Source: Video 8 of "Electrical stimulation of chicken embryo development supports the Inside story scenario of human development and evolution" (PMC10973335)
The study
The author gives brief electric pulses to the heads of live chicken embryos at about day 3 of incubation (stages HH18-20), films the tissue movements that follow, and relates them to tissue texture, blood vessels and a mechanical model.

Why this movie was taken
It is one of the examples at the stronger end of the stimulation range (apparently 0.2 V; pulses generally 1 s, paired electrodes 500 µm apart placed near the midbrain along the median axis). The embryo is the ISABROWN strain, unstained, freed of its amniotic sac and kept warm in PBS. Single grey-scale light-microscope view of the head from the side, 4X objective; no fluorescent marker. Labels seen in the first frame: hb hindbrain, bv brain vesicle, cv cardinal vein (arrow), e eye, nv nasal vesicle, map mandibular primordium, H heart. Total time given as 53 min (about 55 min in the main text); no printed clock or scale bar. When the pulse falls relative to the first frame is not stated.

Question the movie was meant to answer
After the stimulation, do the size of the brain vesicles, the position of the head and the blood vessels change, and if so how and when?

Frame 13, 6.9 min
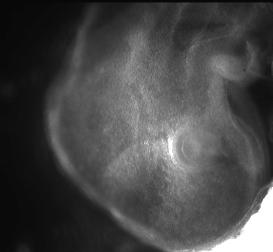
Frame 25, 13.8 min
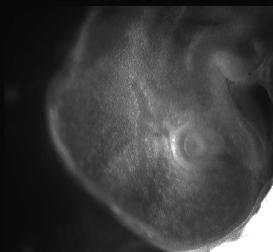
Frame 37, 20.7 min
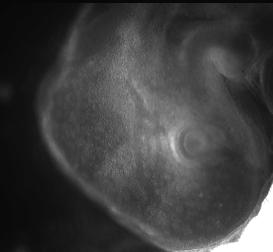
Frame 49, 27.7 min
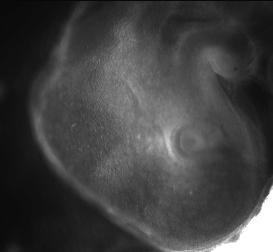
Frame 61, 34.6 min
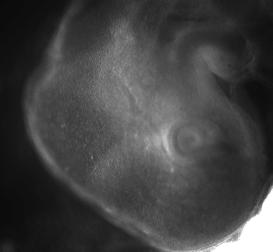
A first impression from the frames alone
The vein widens before the head enlarges and narrows while enlargement continues. The vein channel opens and darkens from about 7 min, before any clear head growth, and is widest near 17 min. By about 28 min it is a narrow streak, although the head goes on enlarging for another 20 min. If blood pressure drove the dilation throughout, a wide vein would be expected to persist. The reversal suggests (inference) a short vascular phase that starts a slower one sustained by lumen fluid or tissue creep. Alternatively, the swelling brain may squeeze the vein, or the wide part may leave the focal plane. The order is visible; the causal link is not shown.

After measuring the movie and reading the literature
Head vein narrows while the head keeps growing
In one chick embryo filmed after an electric pulse, a large head vein widens as the head begins to swell, then narrows to about half its peak width while the head keeps enlarging more slowly.

No heart rate, pressure, focus stack or sham vein series accompanies this movie, so no cause can be shown. What can be checked is the order of events, in one embryo.

In this day-3 chick head, the large vein behind the eye opens and the head then swells. The first 12 frames are a frozen title image, so movement starts at frame 13. The head first shrinks slightly, with a minimum at frame 19, like the brief contraction the author describes. Vein width climbs from 7.6 to 10.3 pixels at frame 29, is halfway down by frame 43 and ends at 5.4. The eye-to-outline distance grows from 124 to 145 pixels, 83% of it after the vein's peak and 42% after frame 49. Optical flow agrees. So the upper and middle vein narrows while enlargement continues; its lower corner does not clearly narrow. The claim that the vein widens before the head enlarges fails: both begin at about frames 19-22.

Focus is the obvious worry, because width follows local sharpness (r=0.94). Blurring the widest frame to late-frame sharpness removes only about 0.3 of nearly 5 pixels, and in Video 9 the vein narrows in three of four rows while sharpness rises. Tissue sliding over the vein is not excluded.

The exact sequence repeats in 0 of 5 other movies. In Video 9 the vein narrows, but whole-head growth stops and the head rotates back, though the midbrain patch still spreads; the Fig. 6 legend already notes that concomitant change. In Video 7 the vessel stays wide. Video 11 is suggestive by eye only.

The reader reasoned that pressure-driven dilation needs a lasting wide vein. That suits an elastic head; the paper models a viscous one, where pressure sets the rate and size accumulates. Expansion is fastest when the vein is widest. I lean, untested, to a transient vascular drive on a slowly yielding head (about 40%). Against it, width tracks head size (r=-0.91) more closely than rate (0.63, or 0.37 over all frames), which fits the rival that the swelling brain compresses or covers the vein (about 33%).

The source reports the dilation and the Video 9 variation, but in the passages and figures opened (Fig. 6a-b, Supp. Figs 7-8) there is no vein time course and no mention of narrowing during continued growth in Video 8. Beyond it, the nearest paper opened concerns brain-ventricle formation, without veins. What is left as new is a modest, single-embryo observation.

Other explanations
1) Expanding neighbouring tissue compresses or covers the vein (about 33%). For: width and size strongly anticorrelated (r=-0.91); final width (5.4 px) is below the start (7.6 px), more than a return to baseline; midbrain patch spreads while the vein narrows in Video 9. Against: width and size rose together in f19-29. Needs depth imaging, not available.
2) Focus/scatter artefact (about 15%). For: r=0.94 with sharpness; steady loss of sharpness near the vein. Against: blur controls narrow the channel too little; in Video 9 the vein narrows while sharpness rises from 0.037 to 0.054. Blur controls are 2D and cannot model light-scattering tissue moving over the vein.
3) Out-of-plane tilt (about 5%): would need about 58 degrees (geometry), while eye and outline stay in side view.
4) Active venous constriction, lower blood volume or weakening heart (about 7%, overlaps the preferred reading); untested.

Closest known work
PMC10973335 (opened, source; nearest): same embryo and vein dilation, and a vein-diameter/movement link in Video 9. It treats vein calibre and head movement as concomitant. Left as new: the measured narrowing of the upper/middle vein while the head of Video 8 still enlarges, in one embryo.
PMC5765195 (opened by passages): review saying early brain-ventricle formation has been proposed to be independent of heart-driven circulation, and citing Desmond and Jacobson 1977 on lumen fluid pressure in chick; no vein calibre, no electric pulse. Desmond and Jacobson not opened.
PMC9674774 (search listing only): nose morphogenesis; no vein result seen. Searches 28-31, 34, 35 returned no paper with this sequence; they cover only open titles and abstracts.

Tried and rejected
Vein opening 'before any head growth': rejected as stated (frozen title in frames 1-12; widening starts as the contraction ends). Pure blur as cause: tested with Gaussian and disk blur, insufficient. Video 9 outline by gradient/circle fit failed on a debris clump, replaced by threshold edge and flow; row 100 in Video 9 widened or was unreadable at low contrast late (18-24 px) and does not show narrowing. Video 9 flow failed across an intensity step and was restarted at frame 17. Midbrain patch flow and whole-head flow disagree late in Video 9. Flow areas may be biased by illumination drift; in Video 8 the outline distance agrees.

